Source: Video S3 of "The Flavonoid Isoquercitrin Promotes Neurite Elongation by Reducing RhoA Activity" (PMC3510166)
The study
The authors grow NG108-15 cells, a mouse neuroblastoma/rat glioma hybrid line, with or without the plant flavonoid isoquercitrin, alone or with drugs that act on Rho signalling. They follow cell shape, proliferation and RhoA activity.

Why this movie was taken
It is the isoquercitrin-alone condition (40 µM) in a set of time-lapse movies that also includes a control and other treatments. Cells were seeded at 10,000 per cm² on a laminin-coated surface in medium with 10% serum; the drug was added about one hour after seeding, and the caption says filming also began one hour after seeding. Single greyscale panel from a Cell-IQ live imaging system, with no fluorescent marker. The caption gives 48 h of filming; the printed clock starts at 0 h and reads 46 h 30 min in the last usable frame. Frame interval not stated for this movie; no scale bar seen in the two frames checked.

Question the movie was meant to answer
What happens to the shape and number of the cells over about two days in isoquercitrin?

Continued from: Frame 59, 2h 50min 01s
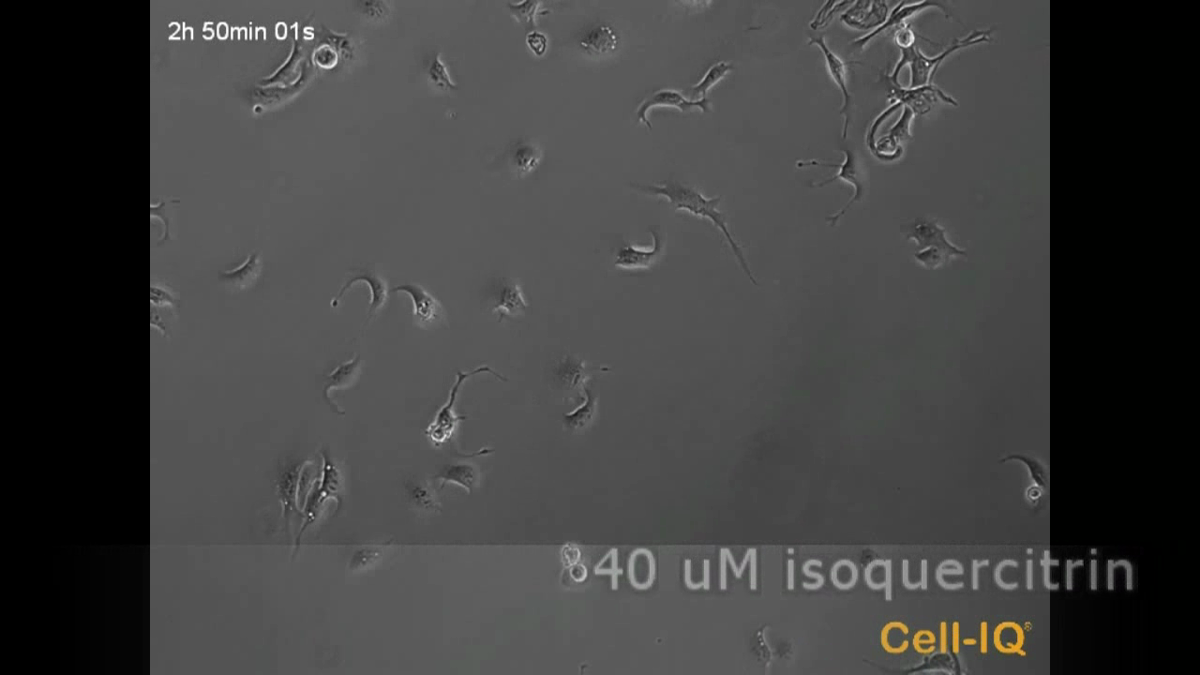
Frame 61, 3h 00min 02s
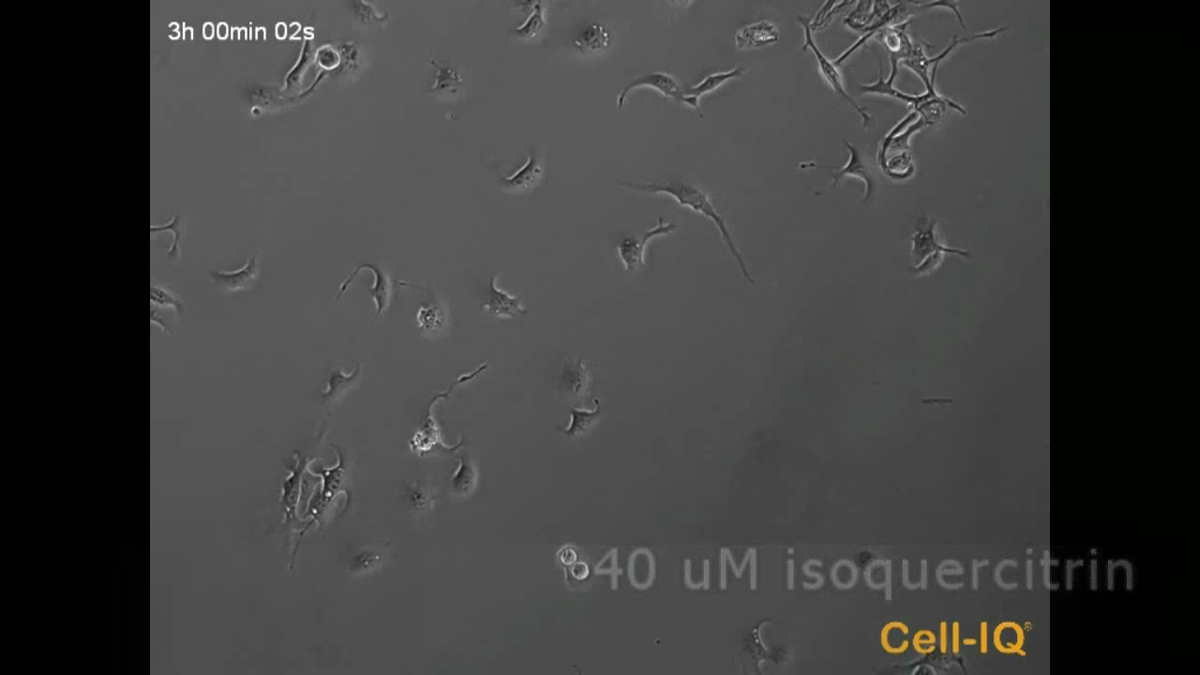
The cells keep cycling between extension and contraction, and only a few processes survive from one interval to the next. The long process right of centre holds nearly its full reach while its soma smooths, so its adhesions are probably resisting contraction better than most. Below it, the curved process of a smaller cell swings outward and ends in a forked tip, suggesting new actin-driven protrusion. The lower spindle cell regains a long tail, reversing its last withdrawal.

The knobbly cell beside the arched one rounds up again, leaving a thin thread where its process had been. This repeated cycle supports reversible contraction over early apoptosis, though stress remains possible. Below the upper-right clump, another cell keeps its bulb-tipped process: the bulb holds its place on the laminin and a fine strand still joins it to the soma, while the cell's lower forked arm is drawn in. Its tip is probably firmly anchored. The cell near the right edge is gone, whether by migration or detachment. No division is visible, and the round pair stays round.

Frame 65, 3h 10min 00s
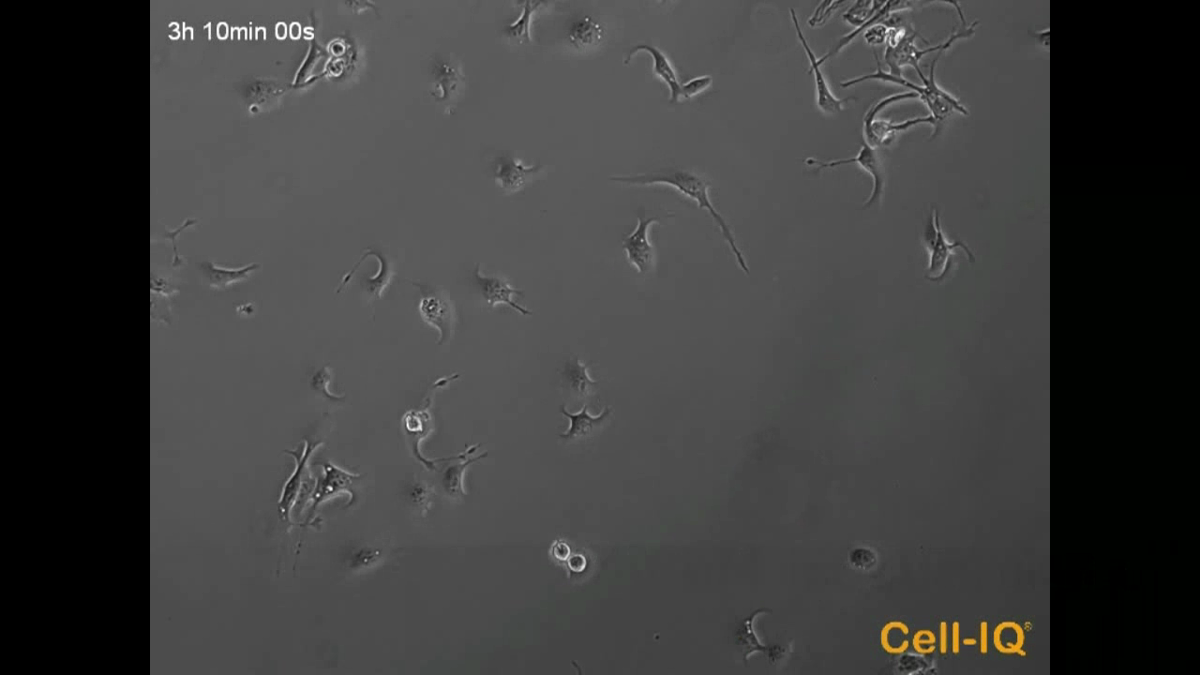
The cells continue to reverse protrusions, but a probable first division now appears. In the upper-left group, one large, round, phase-bright cell, round since at least 2 h 40 min, is replaced within ten minutes by two smaller, touching spheres, as RhoA-driven cytokinesis would produce. Its spindle-shaped and granular neighbours are both still in place, so a neighbour rounding up does not explain the second sphere. No furrow was caught between views.

In the blebbed pair, the bright soma shifts toward its shortening upper process while a curved process stretches behind it, fitting contraction pulling the body toward an anchored tip. The knobbly cell beside the arched one respreads with a short tail, further weakening apoptosis. The small cell's forked process collapses, whereas the long cell right of centre keeps both arms.

Below the upper-right clump, the strand to the bulb thickens, which suggests that the process is being maintained rather than torn. A rounded cell left of the clump, seen only at 3 h, is gone, so it was probably drifting past unattached. These changes still cannot isolate isoquercitrin's effect.

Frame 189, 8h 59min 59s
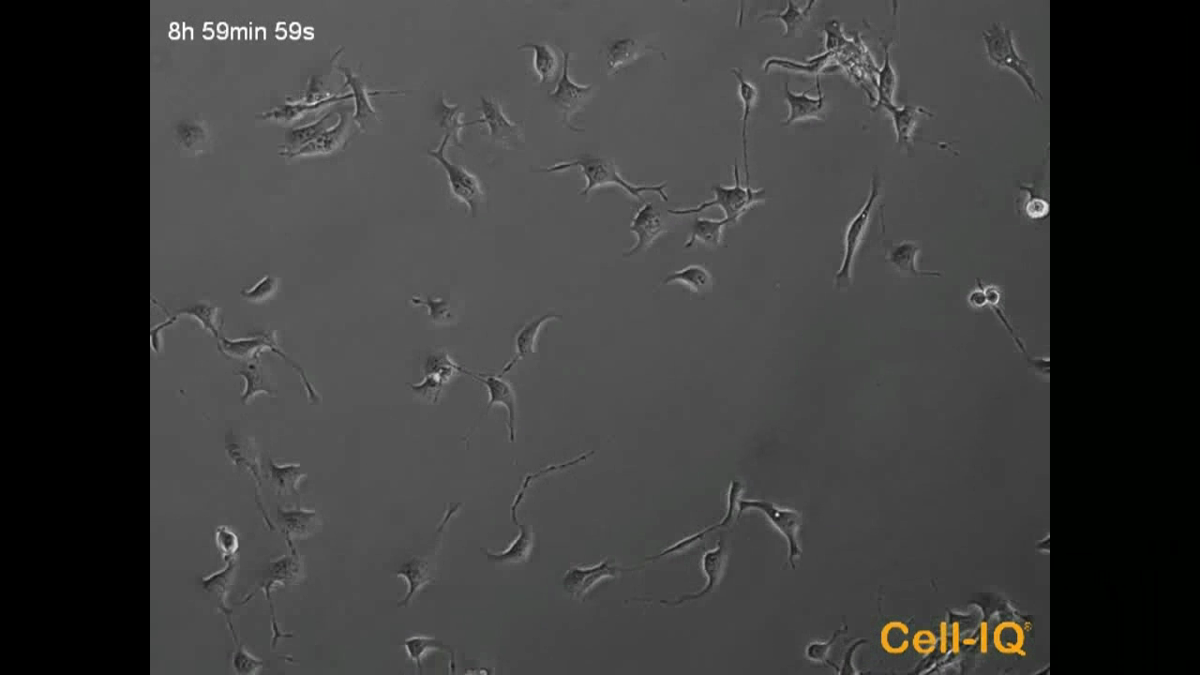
The cells are now dividing repeatedly while they keep remodelling processes. Near the bottom, one member of the round pair spreads by 3 h 30 min, and the other, still round, splits in two by 3 h 50 min. Near the top, a cell has rounded by 4 h, shows a dark central bar like a metaphase plate at 4 h 20 min, and is two touching spheres at 5 h; both daughters are flat by 5 h 30 min. The same sequence follows at left (6 h 30 min), twice near the bottom (8 h 20 min) and near the right edge (8 h 50 min), giving at least six probable divisions. Rounding often lasts about an hour or longer. No furrow was caught, but the repeats leave little room for neighbours merely rounding up. Cytokinesis is known to need RhoA (PMC3325936), so enough activity probably remains for it.

The field is somewhat more crowded, through division and perhaps immigration. Many cells are now stellate or bipolar, some touching neighbours through long processes; one carries a thin, beaded extension. Longer processes fit protrusion outpacing contraction, but time on laminin could suffice.

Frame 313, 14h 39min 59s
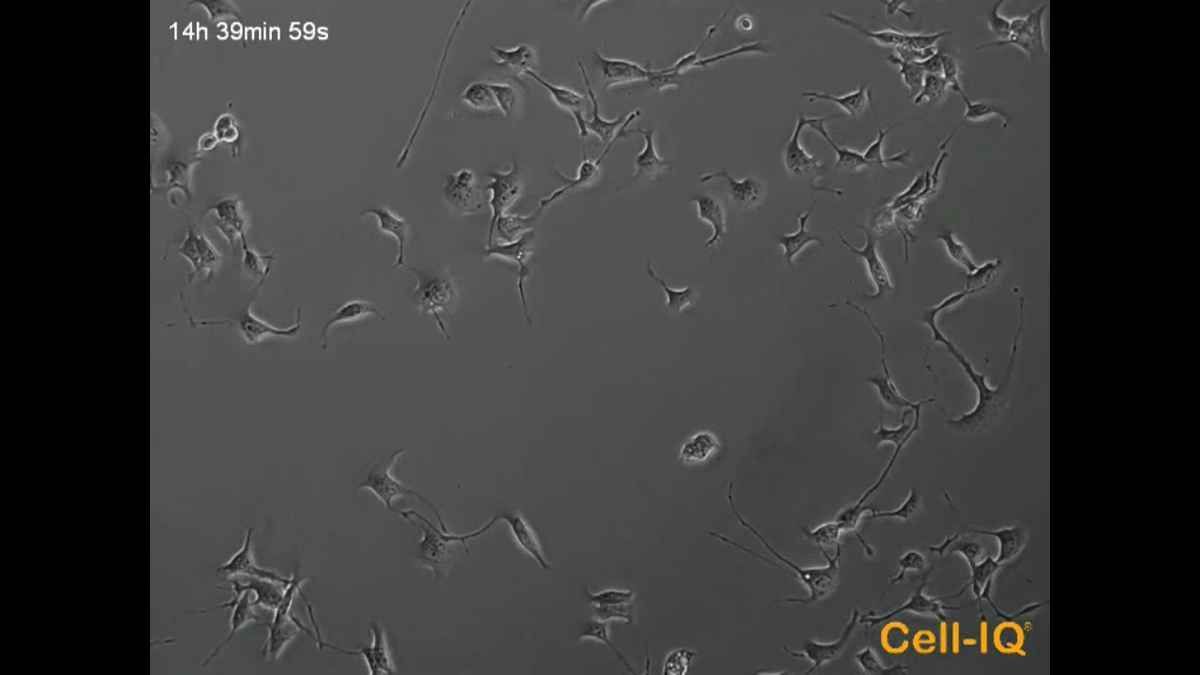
The cells are dividing often, with process growth and the cell cycle running together. At least six round, phase-bright cells become touching pairs: two right of centre at 10 h 10 min and 10 h 20 min, one on the right at 12 h 20 min, two in the upper right between 12 h 50 min and 14 h, and one at upper left at 14 h 30 min. Most daughters whose outcome is visible are flat within about half an hour. One of the 10 h cells stays tethered to a long process from above throughout its hour of rounding, so mitosis need not clear every contact. The right-edge daughters have already respread by 9 h 20 min, still linked by a thin strand.

Process lifetimes differ. A long, straight process enters at upper left by 11 h 10 min and remains; its lower tip advances by a few soma widths, making it a better neurite candidate than the early tails. Another, in the central field at 13 h 50 min, is gone 50 minutes later. At lower right, a cell keeps long arms while its broad margin shifts. One granular cell below centre compacts and turns lumpy; cortical contraction or early apoptosis would fit. Isoquercitrin's contribution still needs the control.

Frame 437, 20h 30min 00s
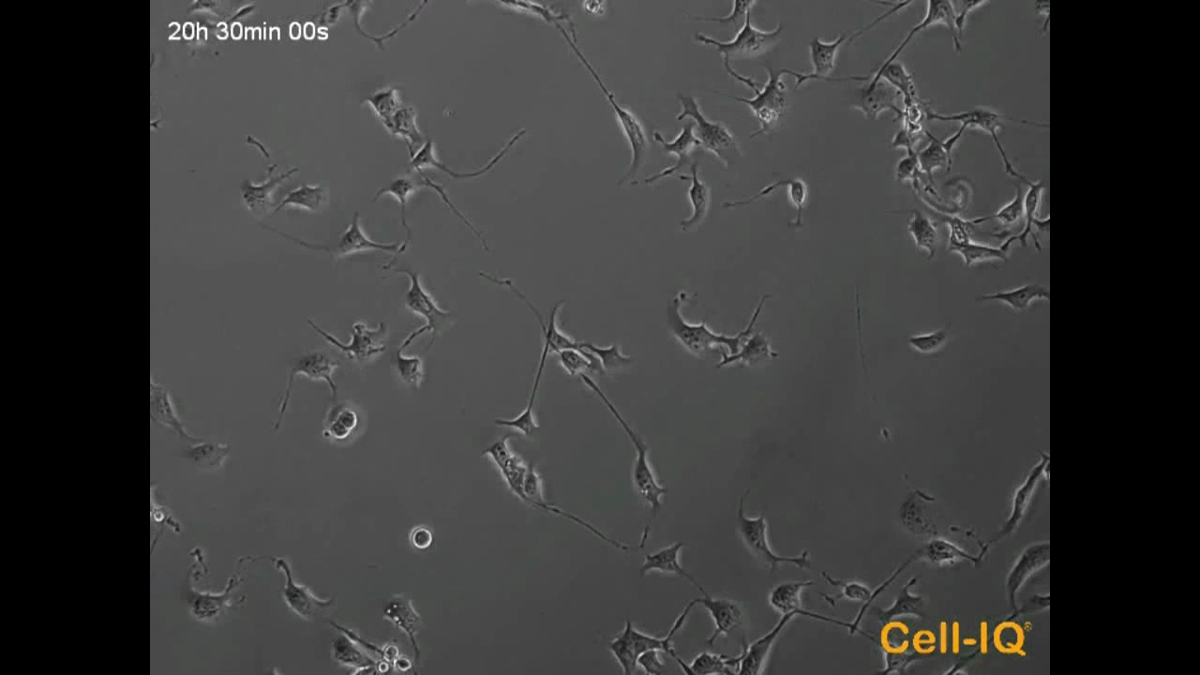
The cells are extending long processes and moving into formerly bare laminin in the middle of the field, where a few now form a chain joined by straight, taut-looking processes. Protrusion still outlasts contraction only for a time: the upper-left process I favoured as a neurite lasts until about 17 h, shrinks to a remnant by 17 h 20 min and then disappears. On the right, a thin thread without an evident soma persists from about 17 h, probably a retraction fibre or process remnant left on laminin.

Division continues. At left, two cells round up within ten minutes of each other by 16 h 40 min. The upper one becomes a pair at 17 h 50 min and its daughters are flat by 18 h 30 min. The lower one becomes a pair at 17 h 30 min beside a granular neighbour, but the structure then stays compact, with a clear boundary inside it, for about three hours. Slow respreading, incomplete separation or death is possible. The granular cell below centre flattens somewhat and survives for hours, weakening early apoptosis. Crowding rises modestly, though migration prevents reading this as a drug effect.

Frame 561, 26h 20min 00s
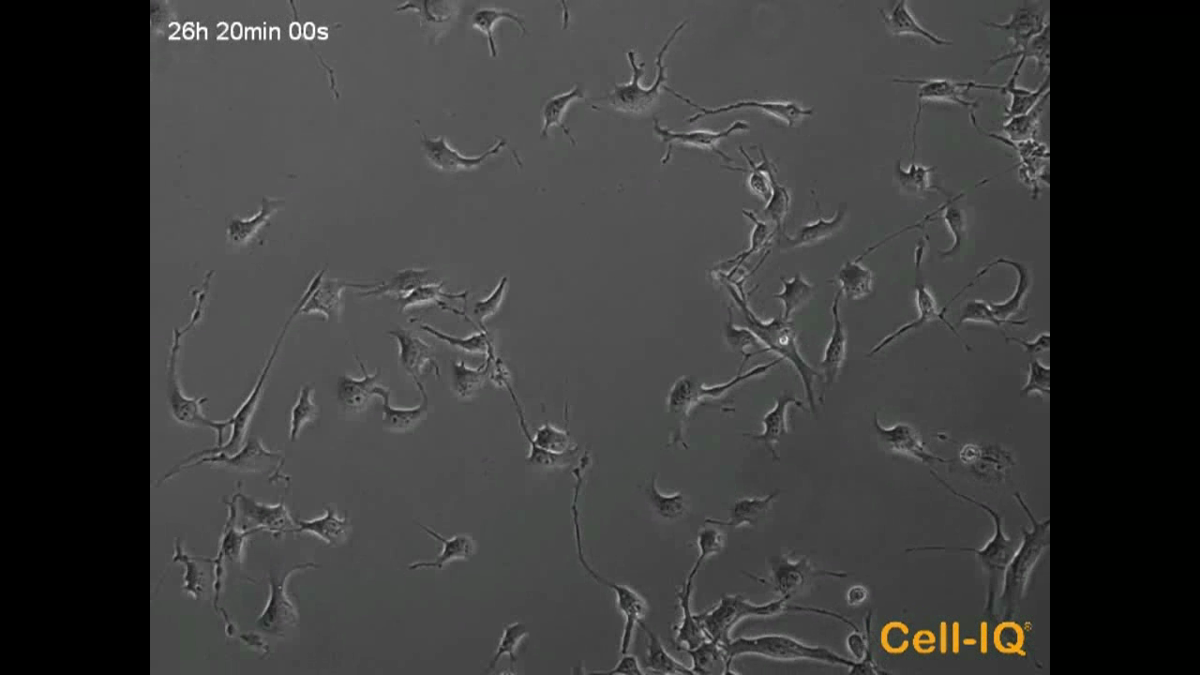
The cells are dividing, migrating and regrouping into loose networks. At lower left, a cell round from about 20 h 10 min becomes two at 21 h 10 min, and its daughters separate within 20 minutes. Near the top, to the right of centre, another rounds up by 22 h 20 min and stays round until 24 h, nearly two hours. It then shows two lobes, and by 24 h 30 min three spheres, which appear to respread as three cells by 24 h 50 min. This looks like a delayed, perhaps three-way division, although a neighbour could be the third cell and no furrow was caught. The compact doublet at left finally flattens by 21 h 50 min into cells with processes, so slow respreading fits better than death.

The central chain disperses within an hour or two, so its links were transient contacts. To its right, a cell with a bright inclusion probably moves downward, spreads broadly by 23 h 30 min and stays the hub of a cluster for nearly three hours. In the lower centre, a cell keeps a long, beaded process whose tip shifts little from 24 h 30 min while its soma moves away, so a trailing, adhesive process fits better than growth-cone advance. The soma-less thread at right fragments and fades, supporting a remnant. These behaviours still do not isolate isoquercitrin's effect.

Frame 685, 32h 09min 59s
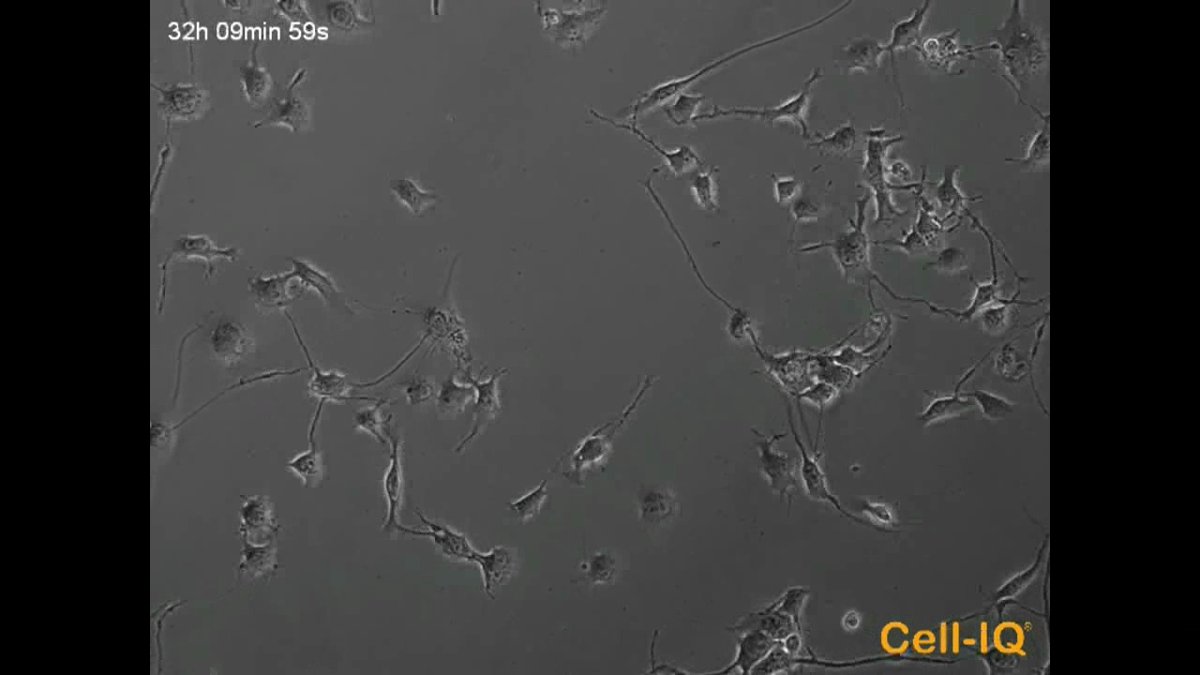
The cells are lengthening processes around persistent anchor points while loose groups gather into tighter knots. In the right-hand cluster, one process is forked by 28 h 10 min. Its upper tip then holds nearly the same place for three hours while the side branch disappears, the shaft straightens and the cluster shifts away. Towing from a fixed adhesion, with tension taking up the slack, therefore explains the added length better than growth-cone advance. A compact soma now lies between shaft and cluster, and from about 27 h 50 min the cluster also carries a thick process with a curled end.

Other links are shorter-lived. The long diagonal process at left is gone by 29 h 20 min, and that group later loosens around a cell with several long arms. In the lower centre, the beaded process is lost, perhaps because its soma moved back toward the tip.

Two compact, phase-bright cells lie side by side near the top at 28 h 10 min, but both were already present as separate cells ten minutes earlier, so they met by migration and are not daughters. No convincing division is seen in this interval. A granular, possibly vacuolated cell at right stays spread for nearly six hours, so immediate death is unlikely. Local crowding reflects aggregation, so it cannot measure proliferation.

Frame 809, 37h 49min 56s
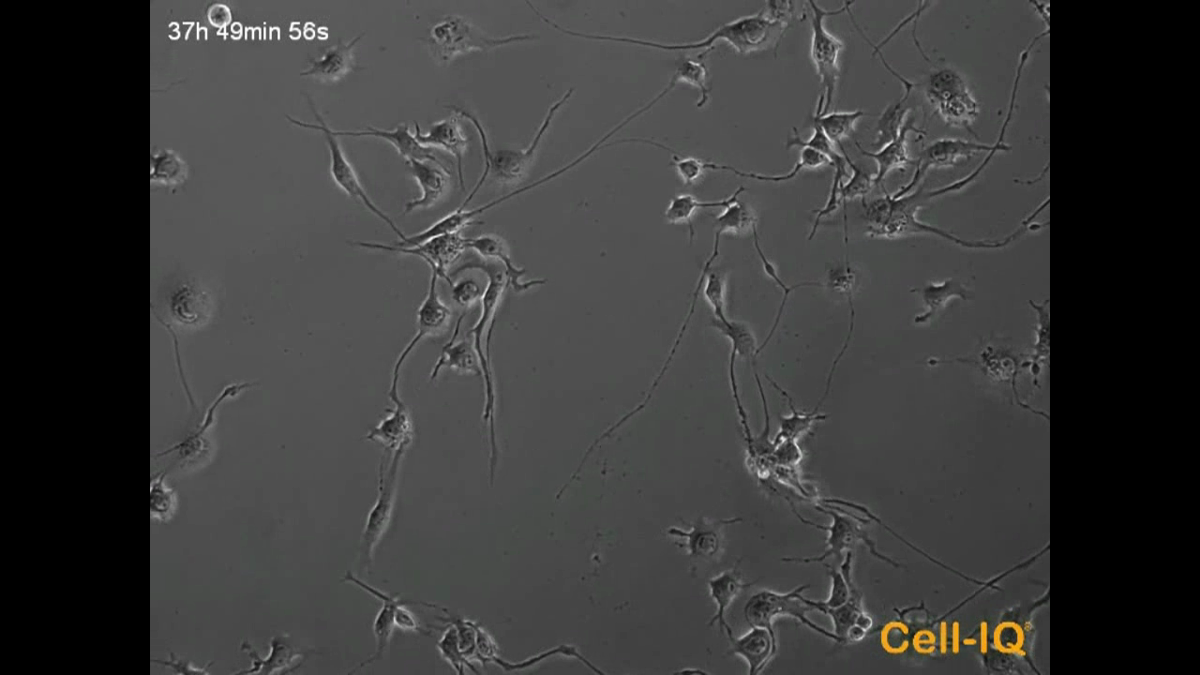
The cells are drawing out long, thin links by moving apart or migrating while their processes stay anchored. A spindle cell near the top crosses toward the left-hand group over about three hours and joins it by 36 h, leaving a straight trailing process that leads back to an upper cell.

In the centre, a beaded process appears to keep its tip in place from about 34 to 36 h while its soma moves up, then the tip creeps outward by 37 h 50 min. Towing probably supplies most of the length, but the late advance suggests some real neurite growth. The right-hand cluster tightens into a knot, then lets cells spread up along its strands. A thread junction beside it holds its place for nearly three hours, so it is probably a firm adhesion site.

At the upper left, a spread cell rounds into a bright sphere within ten minutes at 35 h 40 min and stays round for over two hours, longer than earlier mitoses; a delayed mitosis or loss of adhesion would fit. Two small round bodies at lower right were apart at 34 h 10 min and touch by 35 h 20 min, so they came together rather than dividing. Large areas stay bare, so regrouping still obscures proliferation.

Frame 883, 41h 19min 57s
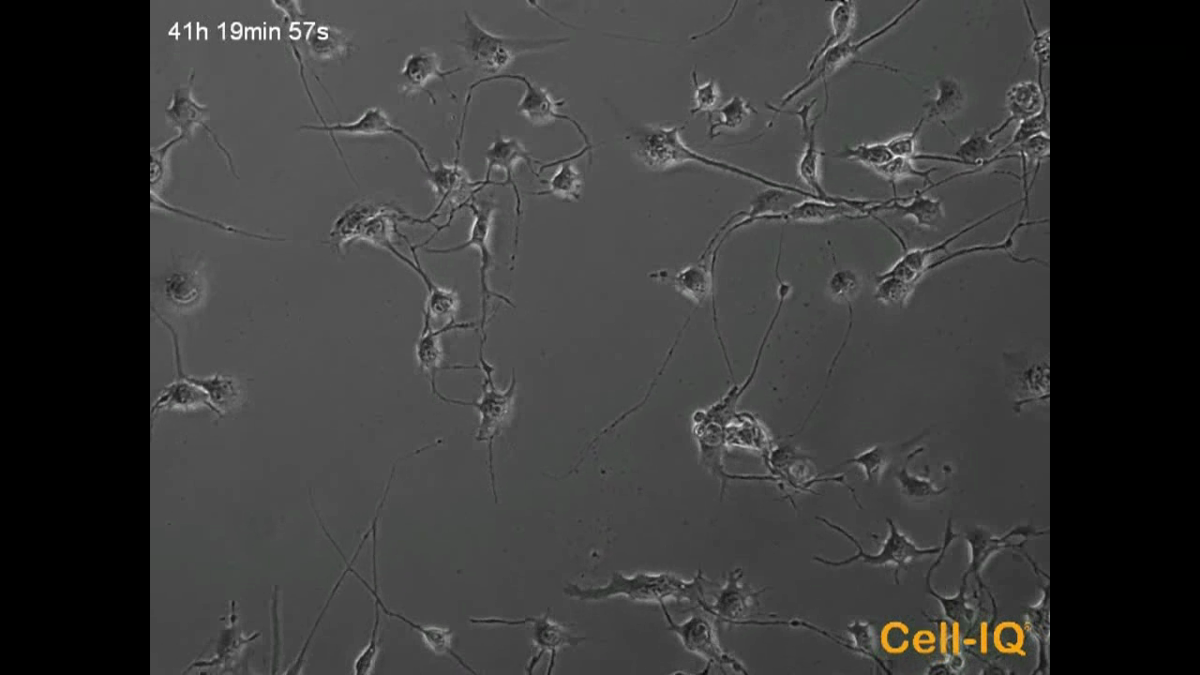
The cells lengthen processes mainly by moving their bodies away from anchored ends. A granular cell leaves the upper-right cluster with a broad front and, by 41 h 20 min, has crossed several body lengths, trailing a straight, thick process. Another soma climbs away from the lower knot and joins the bundle above, still tethered to the knot by a long arc. At lower left, a third moves down and leaves its process behind. Rac-driven protrusion in front and actomyosin pulling on the soma would explain this.

The thread junction stays put while a swelling slides down to it and its side link is lost, supporting firm adhesion there. The central beaded process reaches about one and a half soma widths farther by 40 h, then draws back by more than half of that, leaving specks on the laminin. Its tip therefore does grow a little, but the gain is not kept; the cell now at its upper end may be a newcomer.

The upper-left sphere stays round until about 40 h 20 min, over four and a half hours in all. At 40 h 30 min it is elongated, with two dark lobes inside, as in a dividing cell, and by 40 h 50 min it has left the field at the top. Division after a long delay is therefore more likely than death, although the daughters are not seen to respread.

